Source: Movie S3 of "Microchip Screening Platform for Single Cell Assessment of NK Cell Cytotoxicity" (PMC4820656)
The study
The authors load human primary NK cells and target cells into a silicon-glass microchip with thousands of deep microwells, and use fluorescence imaging to assess the cytotoxicity of individual NK cells.

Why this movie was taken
It is one of three example time-lapses of resting (not IL-2-activated) human peripheral blood NK cells confined with K562 leukemia target cells. The view is a single microwell, about 50 µm x 50 µm, as a composite of fluorescence and transmitted light. Blue: calcein red-orange, labelling NK cells. Green: calcein green in target cells, kept in the cytoplasm while the membrane is intact (viability). Red: DDAO, a covalent dye in the target cells that stays detectable after death; it is weak in live targets and stronger in dead ones. Live targets can therefore look green to yellow. Imaged at 10x, 37°C and 5% CO2, every 3 min in a 12 h experiment; the printed clock (hours:minutes:seconds) runs from 0 to about 10 h 48 min. No scale bar is visible in the frames seen.

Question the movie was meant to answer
How does a single resting NK cell behave among several target cells, and what happens to each target over time?

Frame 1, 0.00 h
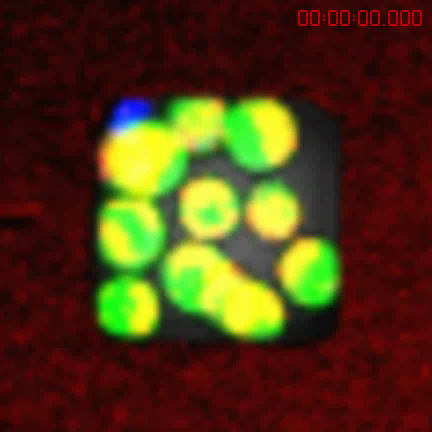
A single resting human NK cell shares a closed microwell with about ten K562 leukemia cells, so it can meet its targets repeatedly and none can leave. K562 cells carry almost no MHC class I and therefore barely engage the NK cell's inhibitory receptors, while ligands for activating receptors such as NKG2D favour attack. In other work, an NK cell that recognises a target adheres, builds an immune synapse, moves its lytic granules to the contact and releases perforin and granzymes; death-receptor ligands offer a slower route. Without IL-2 priming, resting cells vary widely in how many targets they kill, and the movie asks how this one divides its time and which targets die.

At the start every target appears alive: all retain calcein green, so their membranes are intact and no lytic hit is evident. The DDAO signal is uneven within and between cells, probably reflecting dye distribution and display overlap rather than early death. The NK cell, smaller than its targets and marked by calcein red-orange, sits wedged in a corner against the largest K562 cell. They touch, but confinement alone could cause that, so a synapse cannot be inferred. Two joined targets near the lower wall may be neighbours or a dividing pair.

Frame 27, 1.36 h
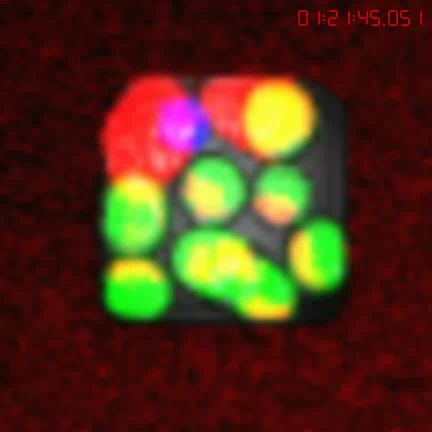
The NK cell has killed two targets in succession, and the one it touched second ruptured first. The large K562 cell it was pressed against changed first: DDAO began to build at its wall side by 0.31 to 0.37 h, as the NK cell slid down that side, and by 0.47 h formed a halo around a core that still held calcein. This suggests apoptosis-like blebbing or swelling before membrane rupture, probably triggered by perforin and granzymes, though neither is visible.

Before that cell ruptured, the NK cell had moved along the wall to the small neighbouring target by 0.68 h, returned to the corner at about 0.8 h, and was back on the neighbour at 0.89 h. The neighbour still held calcein then but had lost nearly all of it three minutes later, and was DDAO-bright by 1.00 h. The large cell lost its calcein only between 1.00 and 1.05 h, with the NK cell overlapping its edge. Both deaths followed NK contact, one within minutes and one after most of an hour, so the initial touch was probably a functional synapse.

The NK cell now lingers between the corpses, overlapping the larger one, while the other targets keep calcein. The DDAO rise in the upper target beside the second corpse may be partly overlap.

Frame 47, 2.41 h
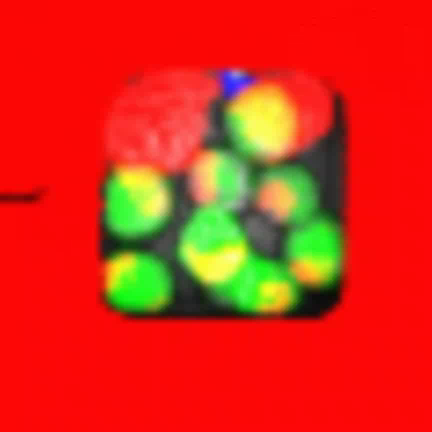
The NK cell has left the face of the large corpse and then stayed put, with no new kill. By 1.42 h it had moved to the upper wall, and it remained there for about an hour as a small wedge between the large corpse and the upper live target. In other work, target death helps NK cells detach, and some pause between kills. Here it may be recovering, constrained by the crowded gap, or testing its neighbour. It now abuts that target, which keeps its calcein, so no lytic hit is evident despite this prolonged proximity.

The second corpse moved from one side of the upper target to the other, and the target now shows a calcein-only margin where they no longer overlap. This strengthens the view that its DDAO rise was mostly overlap. The remaining targets also retain calcein. Their DDAO patches change position, probably through cell rolling or internal rearrangement. The central target looks paler at one edge, but the abrupt DDAO display saturation makes this uncertain. The joined pair near the lower wall comes apart at 1.42 h and closes up again, and by 1.57 h a third, paler cell shows between them. This is a loose cluster of neighbours sliding over one another rather than a dividing cell.

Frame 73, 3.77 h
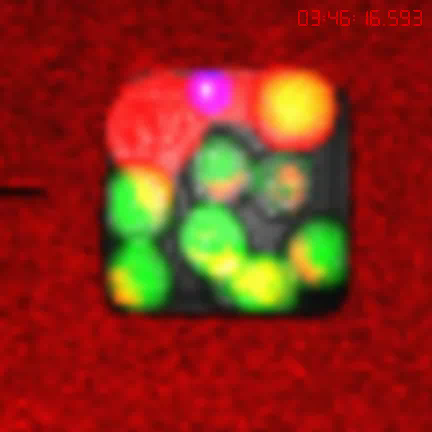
The NK cell has paused without an evident third kill. It stays at the upper wall but drifts away from the upper target toward the large corpse and rounds up by about 3.3 h, suggesting that it has disengaged. It keeps its calcein red-orange, so it appears intact; the added DDAO signal probably comes from overlapping corpse material, although uptake of debris cannot be excluded.

The upper target moves into the corner and gains a DDAO-rich rim around a calcein-positive core. This resembles the first victim before rupture, so a delayed response to the earlier contact is possible. The second corpse, however, now shows on the NK-facing side and may lie beneath this target, so overlap could also explain the rim.

The small target right of centre declines differently: its calcein fades gradually and becomes mottled, without DDAO flooding the cell. No NK contact is visible, so slow membrane leakage or spontaneous stress is more likely than a direct hit. The other targets still hold calcein.

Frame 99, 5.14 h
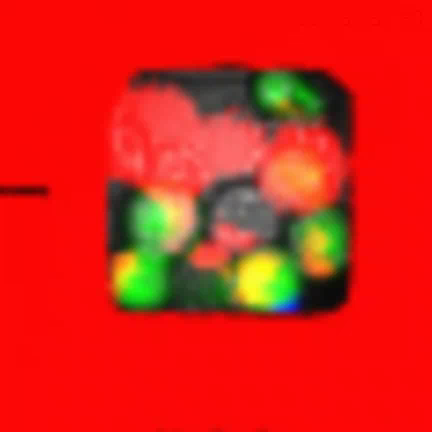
The NK cell has ended its long pause and killed two targets within about six minutes. It leaves the upper wall after 4.56 h, slips off the large corpse and touches the pale upper-central target at 4.88 h, then slides around it. That target holds calcein at 4.98 h and has lost it by 5.03 h. By then the NK cell lies on the large lower-central target, which is still full of calcein; three minutes later that calcein too is gone, leaving a pale body with DDAO patches. The NK cell has already reached the next K562 cell at the lower wall. Abrupt loss within one interval of contact, twice, strongly favours perforin-mediated lysis. DDAO has not yet filled these bodies, so its rise lags behind rupture.

The upper target was failing while the NK cell was still away from it. A small calcein-positive piece appears beside it at 4.40 h, its main body dims, and by 4.61 h a smaller calcein-positive body sits in the corner beside a ragged DDAO-rich mass. This fits slow, apoptosis-like fragmentation after earlier contact, although overlap could contribute. The DDAO-rich mass now covers the small right-of-centre target, whose faint calcein shows through as a core. A pale, calcein-poor cell beside the lower-central target was visible before the NK cell arrived there.

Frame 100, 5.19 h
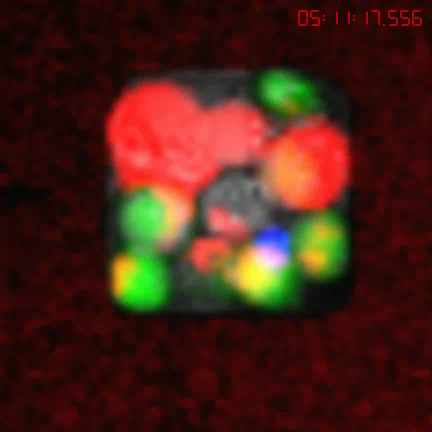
The NK cell is still on the move around the K562 target at the lower wall, which it reached at 5.09 h. In about three minutes it has gone from the target's wall-facing edge to its inner side, where its calcein red-orange now partly overlaps the target's signal. That is roughly 13 µm, or over 4 µm per minute if it took a direct path, so the cell is clearly motile after its recent kills. The overlap suggests it lies partly over or under the target, which fits crawling around the surface in search of activating ligands. No arrest is seen, but movement alone does not rule out a hit, because this cell has just lysed two targets during contacts of only a few minutes.

The target still holds calcein, so its membrane has not failed; a decline of about one sixth since the previous image is too small to call leakage. The central calcein-negative bodies and the older corpses are essentially unchanged. The sharper corpse outlines accompany a display-background drop, so they do not indicate new death.

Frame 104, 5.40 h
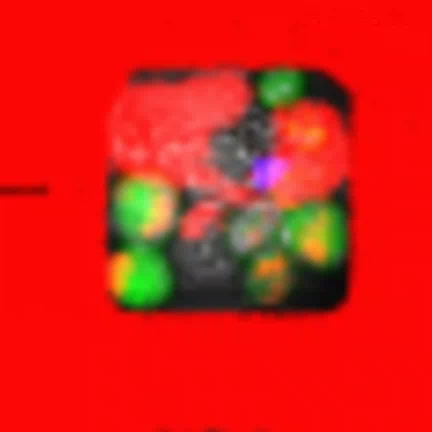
The lower-wall target is dying from the NK cell's recent visit. Its calcein begins to fall as the NK cell leaves at 5.24 h, drops by about a third by 5.30 h and by more than half by 5.40 h, leaving a small, dim body at the lower wall. Such loss over about ten minutes fits a brief lytic hit followed by membrane leakage, slower than the two central kills but quicker than the first victim's. The membrane may have partly resealed, because some calcein remains. The pale, mottled body beside it is probably not a fragment but the calcein-poor cell that already lay there before the visit. DDAO has not flooded either body, unlike the first victims.

The NK cell moved on to the DDAO-rich cell at the side wall, overlapping it at 5.30 h and staying at its margin. The calcein core there lies where the DDAO-rich mass covers the small right-of-centre target; it has nearly gone by 5.40 h, leaving a patch further up. That target had been fading for hours, so this contact may have finished it rather than started its death. The corner target turns ragged, then rounds up with dimmer calcein; it is not clearly dead. The remaining side-wall targets keep calcein.

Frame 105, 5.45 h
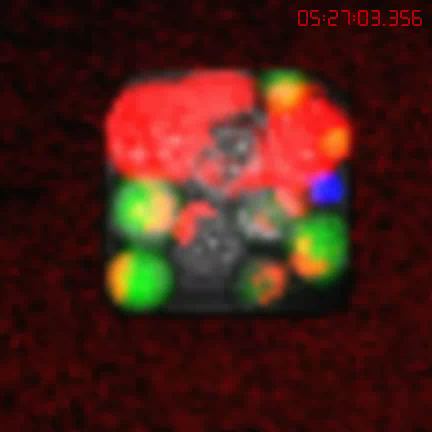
The DDAO-rich mass at the side wall is probably completing its death as the NK cell leaves. Over about three minutes its DDAO-bright area spreads inward until it meets the large corpse, and no calcein remains where the small right-of-centre target lay beneath it. The one calcein-positive patch left, at the wall-facing edge, is probably the loose fragment that has accompanied the corner target since 4.61 h. The right-of-centre target's membrane has therefore probably failed, although overlapping corpses blur its outline. Its decline began long before this visit, so the latest contact may have hastened death without starting it.

The NK cell crosses from that mass's inner margin to the side wall, roughly 13 µm or over 4 µm per minute. It is now compact, between the dying cell and the live target below. That target keeps its calcein, and no synapse is evident.

The corner target's new DDAO-rich side faces the expanding body, so overlap is likelier than death. The small lower-wall body and the pale cell beside it stay calcein-poor, supporting lasting damage.

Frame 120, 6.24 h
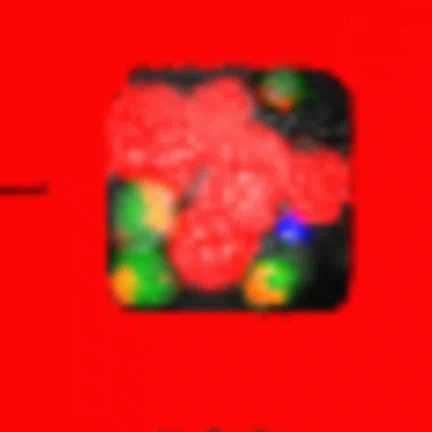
The NK cell has probably killed the live side-wall target it had just reached. It lies across that target's upper margin at 5.51 h, and within the next three minutes the target's calcein falls by half or more, to little above the level of the corpses, as expected after a lytic hit. A DDAO-bright corpse covers it at first; as that slides off, from 5.87 h, the target emerges as a faint, DDAO-poor ghost beside the wall. DDAO has not yet risen in it, as in the central bodies just after rupture.

The small body at the lower wall is a separate cell throughout: it is the target hit before 5.40 h, and it keeps roughly half its calcein or less. It looks brighter in the latest image, but a leaky cell would not readily refill with calcein, so overlap with the ghost or a focus change is more likely than recovery.

The two calcein-negative central bodies now fill with DDAO, even at 6.08 h when background is low, confirming death about an hour after calcein loss. The older side-wall corpse contracts and separates from the large corpse, so its apparent swelling was partly overlap. The NK cell travels little and sheds its DDAO overlap by 6.08 h, so it appears intact. The corner target dims gradually, while the targets on the opposite wall retain calcein.

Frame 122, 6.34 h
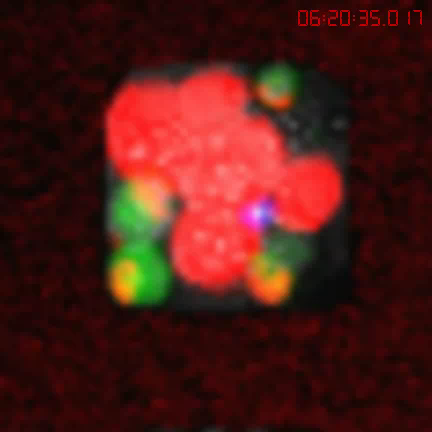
The NK cell is still moving, but it turns inward among dead targets rather than settling on a live one. It travels about 6 µm in the first three minutes, then roughly half that distance, and wedges into the junction of the corpses. The DDAO along its inner side appears as it enters, so overlap is likelier than debris uptake, and its retained calcein red-orange suggests an intact membrane. It may be probing residual ligands on dead cells or simply be trapped among them.

The lower-wall body's brightness at 6.24 h did not last: its calcein is back to its earlier reduced level by 6.29 h, as the faint ghost of the side-wall target separates from it. A duller calcein patch returns where the two meet again, so overlap explains the change. The body keeps a steady remnant of calcein, which fits a cell already injured but not emptied.

The side-wall corpse rounds up and drifts off the wall. The corpses stay DDAO-bright with low background, confirming death, while the opposite-wall targets keep calcein and the corner target stays dim.

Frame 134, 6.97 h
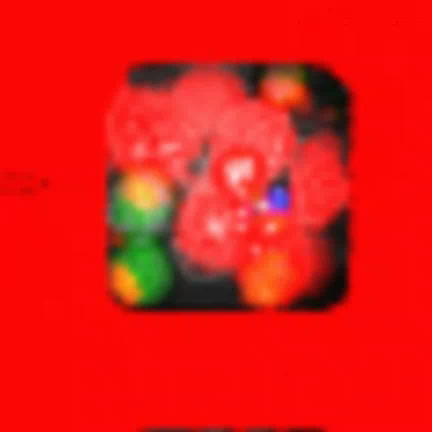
The NK cell squeezes past the injured lower-wall body and then pauses among the corpses, without clear evidence of a new kill. At 6.45 h it presses against that body, whose calcein looks fuller only while the faint ghost of the side-wall target lies over it. By 6.50 h the ghost has shrunk to a small, mottled remnant, and at 6.55 h a broad DDAO halo surrounds the lower-wall body. The collapsing ghost, in which DDAO would be expected to rise late, or a shifting corpse may supply much of that halo. The body's own calcein settles about a quarter below its earlier level and then holds steady, only slightly more than the fade in the untouched opposite-wall targets, so a further lytic hit is possible but unproven.

The NK cell left promptly, moving about 9 µm in six minutes, then stayed compact and calcein-positive between corpses from 6.66 h. Such a pause fits detachment and recovery, or simple confinement.

The corner target becomes more DDAO-weighted without visible NK contact, even when background is low, so slow decline continues. The central corpses rearrange around a pale-cored, DDAO-rimmed body, probably corpse remodelling. Both opposite-wall targets keep calcein.

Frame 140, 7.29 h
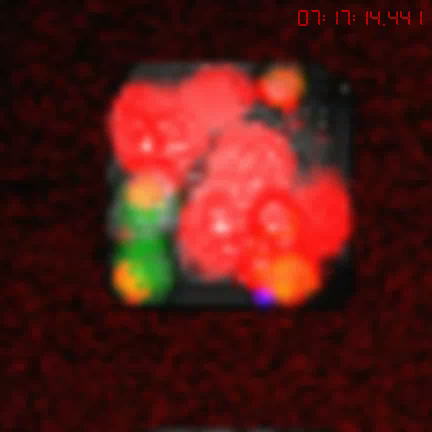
The NK cell has ended its short pause and returned to the lower-wall target, which it visited at 6.45 h. It squeezes out from between the corpses, stretches against the target by 7.13 h, then crosses its surface. In the last three minutes it covers roughly 9 µm and reaches the lower wall as a small, compact cell. Quick passage with no arrest fits scanning or a brief contact better than a long-lived synapse, though a short lytic hit is possible. Its added DDAO signal fades as it clears the crowded cells, again pointing to overlap.

The target still holds its remnant of calcein in a compact, DDAO-rich body, so no further rupture is evident. Its calcein-positive part shifts across the DDAO halo at 7.18 h and then separates from most of it, so that halo probably belonged largely to neighbouring dead material.

The pale-cored corpse and side-wall corpse drift toward the lower wall, probably passively as the NK cell disturbs the pack. The opposite-wall targets keep calcein, and the corner target stays compact with a faint calcein rim.

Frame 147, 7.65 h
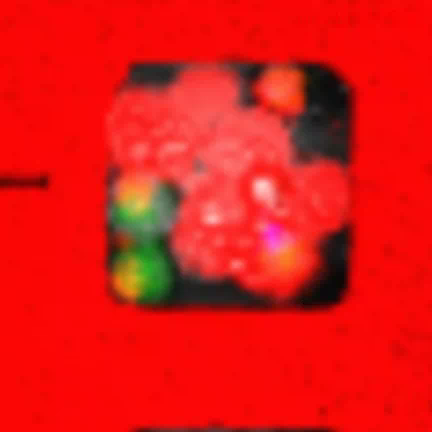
The NK cell has switched from scanning to holding on to the lower-wall target. It crosses the target's surface in two quick steps, roughly 14 µm in six minutes, then from 7.39 h stays within a few micrometres of its inner face, where it meets the corpses. About 15 minutes of arrest after such fast movement fits a synapse, in which motility stops while granules are delivered, although wedging in the crowded gap could also hold it.

The target stretches at 7.34 h, and its calcein then becomes more diffuse and at times dimmer within a broad DDAO surround. The dimming fluctuates from one image to the next without a lasting drop, so it probably reflects the NK cell and corpse material covering the target rather than new leakage. This target had already lost most of its calcein by 5.40 h, so little contrast remains to reveal a second hit, and the contact's effect is still open.

The NK cell keeps its calcein red-orange; its added DDAO signal again fits overlap. The opposite-wall targets retain calcein despite some fluctuation, and the corner target stays dim and DDAO-weighted.

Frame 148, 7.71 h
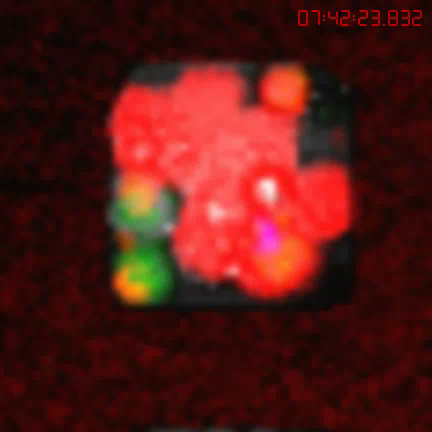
The NK cell is still holding on to the lower-wall target, extending its arrest to almost 20 minutes. It shifts by only about 1 to 2 µm along the target's inner face and looks slightly elongated there, as expected if it remains attached and adjusts its contact, although wedging among the corpses could also hold it.

The target has not lysed. Its remaining calcein now occupies a broader, rounder area within the DDAO-rich body, so the dimming I described at 7.65 h was not a steady leak toward rupture. The NK cell's small shift probably uncovered part of the target, and lower display background also makes its outline clearer. A small calcein-positive patch appears between the NK cell and the pale-cored corpse; it could be a bleb or a newly exposed edge of the target, and one frame cannot decide.

The corpses barely move, the opposite-wall targets retain calcein, and the corner target keeps its faint calcein rim.

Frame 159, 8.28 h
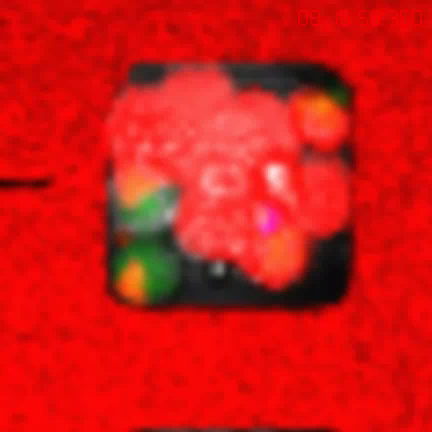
The NK cell has stayed with the lower-wall target for most of an hour since 7.39 h without emptying it of its remaining calcein. The NK cell shifts only about 3 to 4 µm overall, slipping toward the side-wall corpse around 8.07 h and partly back by 8.28 h. Such a long arrest without abrupt loss fits an unproductive or sublethal contact, a slow death-receptor route, or plain trapping among corpses. The NK cell retains its calcein red-orange even at 8.18 h, when the DDAO overlap almost vanishes, so it remains intact, although its signal is becoming smaller and weaker.

The target looks patchy at 7.92 h, but calcein shows again by 8.07 h and a calcein-rich margin at 8.18 h, so changing overlap causes much of the fluctuation. Over the whole contact its calcein falls by about a third, little more than in the opposite-wall targets that the NK cell never touches. Gradual dye loss common to all the cells could therefore account for most of it.

The corner target moves about 8 µm along the walls without NK contact and exposes a calcein-positive edge, perhaps a bleb. Its membrane may still be intact, so its delayed death is less certain. The opposite-wall targets keep calcein.

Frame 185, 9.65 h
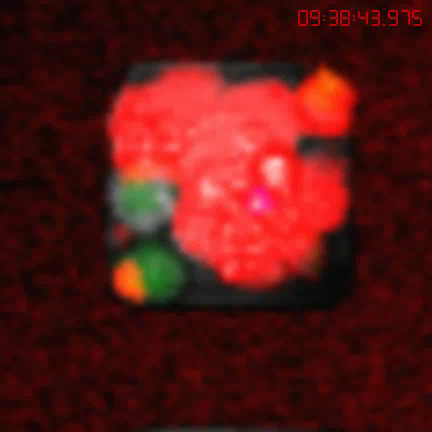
The lower-wall target loses its last calcein at last, after more than an hour of close NK contact. It still has clear calcein at 8.49 h, but the signal shrinks by 8.76 h and is reduced to small, shifting patches from 8.97 h. Only a faint trace remains at its outer edge by 9.65 h, within a DDAO-rich mass. The opposite-wall targets change little over the same time, so this is more than general dye fading. The gradual loss suggests slow leakage or fragmentation rather than abrupt rupture, and corpse material spreading over the target may exaggerate it. The cell had already lost more than half its calcein soon after the contact at 5.09 to 5.19 h, so this may be the delayed end of that early hit; a death-receptor signal during the long contact could have contributed, but nothing in the movie reports it.

The NK cell withdraws only about 5 µm, deeper among the corpses. Its calcein red-orange dips at 9.17 h but recovers by 9.44 h, consistent with transient overlap and an intact membrane.

The corner target tucks into the corner and keeps some calcein, so its death is still unproven. The opposite-wall targets also retain calcein; the upper one's DDAO-overlapped zone shrinks, which probably reflects changed overlap with the adjacent corpse.

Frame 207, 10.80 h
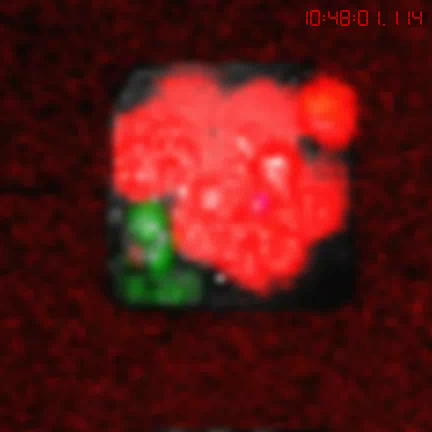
The NK cell has stopped hunting, and the last calcein-positive targets along the opposite wall now break up without it ever reaching them. It stays put among the corpses for over an hour. Its calcein red-orange becomes smaller and dimmer until barely detectable by 10.80 h, so dye loss, deeper burial or declining health are all possible; death is unproven. The lower-wall target's final calcein trace is gone by about 9.8 h, supporting its delayed death.

The upper opposite-wall target suddenly looks bright and round at 9.75 to 9.80 h, then becomes ragged within three minutes and stays a mottled, shifting group of calcein-positive pieces. A cell cannot readily regain calcein, so this brightening may be rounding or condensation before apoptosis-like fragmentation, or a focus change. The lower cell loses its DDAO-rich side by 10.22 h and has split into two smaller calcein-positive bodies by 10.43 h, by division or fragmentation. These pieces still retain calcein, so they are not fully lysed, but neither original target remains a smooth, intact cell. With no NK contact, crowding, exhausted medium or debris are likelier causes than a synapse.

The other corner target becomes more DDAO-weighted with a faint calcein core, consistent with slow leakage. Overall, this resting NK cell probably killed several targets serially, with rapid lysis after brief contacts and some slower deaths.

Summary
A resting NK cell, confined with ten or eleven K562 cells, appears to kill serially: it contacts a target, probably delivers a cytotoxic signal, detaches and moves on. Calcein loss reports failed target membranes; perforin, granzymes and death receptors are not visible. At 0.00 h all targets retain calcein and the NK cell touches the largest. A small neighbour loses calcein at 0.94 h and the largest at 1.05 h, both after contact. A pause of about three hours follows at the upper wall, during which the upper target begins to fragment and a right-of-centre target fades. The NK cell then resumes hunting and empties two central targets of calcein at 5.03 and 5.09 h, damages the lower-wall target by 5.40 h and the side-wall target by 5.56 h. DDAO fills the central corpses by about 6.1 h. From 7.39 h it stays near the injured lower-wall target, whose last calcein fades by about 9.8 h. By 10.80 h the NK cell is dim and stationary among corpses, and the two untouched targets on the opposite wall have broken into calcein-positive pieces.

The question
Largely answered. This resting NK cell alternates scanning, brief contacts, pauses and one prolonged contact, so its activity is episodic: two kills in the first hour, then a burst of about four within 35 minutes after 5.0 h. The description of the movie set, which lists 0, 2 or 8 kills for movies 1 to 3, implies eight here. Eight targets plausibly fit: the largest, its neighbour, the two central ones, the lower-wall, side-wall, right-of-centre and upper targets. Contact just before calcein loss is clear for the first two, the two central and the side-wall targets, and likely for the lower-wall one. The right-of-centre and upper targets declined mostly away from the NK cell, so their cause is less certain, and a pale cell in the lower cluster lost calcein with no contact seen. Overlap, display saturation and general dye fading blur the later events.

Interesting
First, deaths take different forms. The first victim gains a DDAO halo while retaining calcein for more than half an hour, whereas the central bodies lose calcein within one three-minute step and fill with DDAO about an hour later. In the companion well with two kills, calcein also vanishes in one step on contact and DDAO rises afterwards, so that order seems typical of fast lysis. The first victim may have died by a slower, apoptosis-like route; confidence is moderate. Caspase and granzyme B reporters with a membrane-impermeant dye would test it.

Second, the lower-wall target loses more than half its calcein within about fifteen minutes of contact but takes over four more hours to lose the rest. A sublethal hit with membrane repair, granule depletion or a later death-receptor signal could explain this; confidence is low, because untouched targets also fade by about half over this period. Imaging CD107a-labelled degranulation while blocking FasL and TRAIL would separate these, with target-only wells showing spontaneous loss.

Third, two targets beside the first victim's corpse hold calcein for nearly ten hours without NK contact, then break up. Proximity to a corpse alone did not doom them quickly; late stress in a crowded, sealed well is a possible cause. Ligand staining, 3D tracking and target-only wells of equal density would test this.

